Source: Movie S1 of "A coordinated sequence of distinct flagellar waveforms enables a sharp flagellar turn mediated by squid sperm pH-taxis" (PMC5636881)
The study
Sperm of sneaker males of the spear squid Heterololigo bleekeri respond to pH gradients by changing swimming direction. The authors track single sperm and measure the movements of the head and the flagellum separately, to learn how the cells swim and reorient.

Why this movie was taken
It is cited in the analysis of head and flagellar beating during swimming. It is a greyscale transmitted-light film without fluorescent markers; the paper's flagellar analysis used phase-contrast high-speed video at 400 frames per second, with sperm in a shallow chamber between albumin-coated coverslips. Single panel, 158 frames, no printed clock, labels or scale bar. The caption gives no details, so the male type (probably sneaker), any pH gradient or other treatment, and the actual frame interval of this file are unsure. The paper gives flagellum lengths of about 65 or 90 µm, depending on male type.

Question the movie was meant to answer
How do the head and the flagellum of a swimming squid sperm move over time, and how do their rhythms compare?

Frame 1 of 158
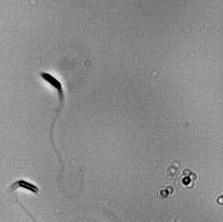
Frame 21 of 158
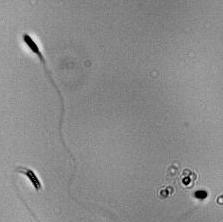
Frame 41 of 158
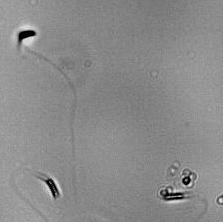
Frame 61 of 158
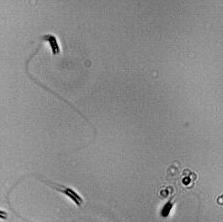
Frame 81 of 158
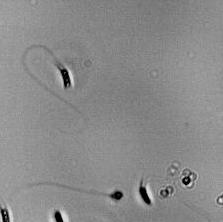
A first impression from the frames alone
Cells that arrive heading toward the top of the field turn back toward the bottom, by either sense of rotation. Seen: the upper sperm heads up and left (1-21), folds over and faces down or down-right (59-99). The third sperm enters heading up and right (9-18), faces left (36-45), then down (59-90) and leaves by the bottom. The lower-left sperm enters heading up (86-99), turns through right (108) to down (126-158). The facing sperm enters heading left or up-left (95-104) and faces down or down-right by 126-152. The upper and lower-left cells turn clockwise; the third and facing cells turn the other way. The notes treat each turn separately. Inference: a shared final heading reached by opposite rotations suggests a cue along this axis, such as a pH gradient, rather than one fixed turning habit. Against it: few cells, unknown treatment, and the upper sperm points upward again by 158.

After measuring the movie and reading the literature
Squid sperm U-turn back, turning either way
Of five squid sperm tracked in this clip, four that were heading upward turned back, two clockwise and two counterclockwise (one of each confirmed by two separate measures); the paper already explains such returns as reactions at the edge of an acidic sperm cluster, and the shared downward exit adds little evidence of its own.

What could not be tested comes first. The paper has no second movie, so there is no gradient-free control, no rotated gradient, and no marked cluster centre. The tests possible inside this clip mostly count against using the shared exit heading as evidence of a cue.

Five sperm have long tracks. Four are heading upward when they turn back. The upper, lower-left and facing cells reverse in open water through 151-163 deg and leave heading down or down-right, and these headings survive moving the measurement windows. The third cell brushes debris, first goes left, and is down only on a re-linked fragment. The neighbour runs rightward and turns beside debris. The upper cell later bends mostly rightward. So the title's 'cells' means three firm cases and one weak one of five.

Both rotations occur. Path and head axis agree for the lower-left cell, clockwise, and the facing cell, counterclockwise. The upper cell is clockwise by its head and by the paper's own arrows, though its hairpin path is ambiguous. The third is counterclockwise by path but weak by head.

Does a common exit imply a cue? With the measured entry headings, a fixed U-turn ends in the lower half for all sixteen combinations of sense. The apparent tightness of the exits depends on one late window. Only two of four entry headings fall within the paper's 30-deg cone about vertical, and a single nearby centre fits only one of four.

A cue is still likely, on outside evidence. The upper cell's track is a panel of supplementary Fig. S4, with the same background ring and second cell, and that figure shows turns at the periphery of sperm clusters. The paper says cells leaving a cluster almost always return, that turns start when swimming away down the acid gradient, and that exit headings vary. Its picture, a gradient that decides when to turn rather than where to point, covers this movie. That the cluster lies below is my inference, at about even odds.

The small remainder is turning hand. All 18 examples in Fig. S4 look clockwise and the text does not discuss whole-cell sense. Here the two clockwise cells had dark heads at onset and the two counterclockwise cells mostly double-lined ones, as if at different depth or roll, but the neighbour breaks the rule. This is a lead for someone with depth-resolved recordings, not a finding.

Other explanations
1. Upward entry plus a stereotyped U-turn, no steering at exit (about 0.65 as the reason exits are shared; compatible with pH as the trigger). For: 16 of 16 sense combinations end down; with 30-deg jitter 64% of simulated sets are all down. Against: the window-dependent R of 0.97; the third sperm's overall change is 234 deg, not 156.
2. Chance or framing (about 0.2). For: four headings share some half-plane half the time; the field is a crop. Against: cluster-edge setting.
3. Debris contact as cause (about 0.1 in general). For: the third and neighbour cells (2 of 5) touch debris, though the third's turn is under way before contact. Against: the upper, lower-left and facing cells turn in open field.
4. Spontaneous turns without a gradient (about 0.1). No control movie; the paper says runs are otherwise nearly straight.
5. Turning sense set by the side or depth of the cell (about 0.5; inference). For: at turn onset the two clockwise cells have solid dark heads (core grey 2-7) and the two counterclockwise cells mostly double-lined heads (core 46-118) (seen). Against: the neighbour is double-lined (36-119) before its clockwise turn; 2 versus 2 would arise by chance one time in three; head look also changes during turns and depth is not measured.

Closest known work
Nearest: PMC5636881 (source, opened and read). Same return turns, population angles, and this very cell in Fig. S4. Differs: does not discuss turning sense.
PMC4365479 (passages opened): Ciona sperm turn then swim straight after sensing attractant. Same trigger-then-turn logic; those cells circle at rest, and the passages read do not treat choice of sense.
PMC8404977 (passages opened): squid sperm dimorphism; no turning data in the passages read.
PMC6226504, PMC10061002 (abstract openings only, not opened): calcium and flagellar asymmetry in turning.
The 2013 squid pH-taxis paper cited by the source was not found, so not read.
Left as new: only that both turning senses occur in one field, a small unreported detail.

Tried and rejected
- Shared exit heading as proof of a cue: rejected by enumerating senses.
- Exit clustering R 0.97: not kept, since it hinges on one hand-chosen window.
- Choosing the rotation that best points downward: in the three open-field turns the observed sense beats the alternative in 2 of 3 (-45 v -79, -77 v -117, -64 v -6). Uninformative.
- One radial centre: fails for 3 of 4 cells.
- Head look as predictor of sense: 4 of 5, neighbour against. A lead only.
- Loop period as clock: 6-15 frames, too variable.
- Corrected from my first draft: run speeds are 83-121 um/s, and path and head agree on sense in 2 cells, not 3.

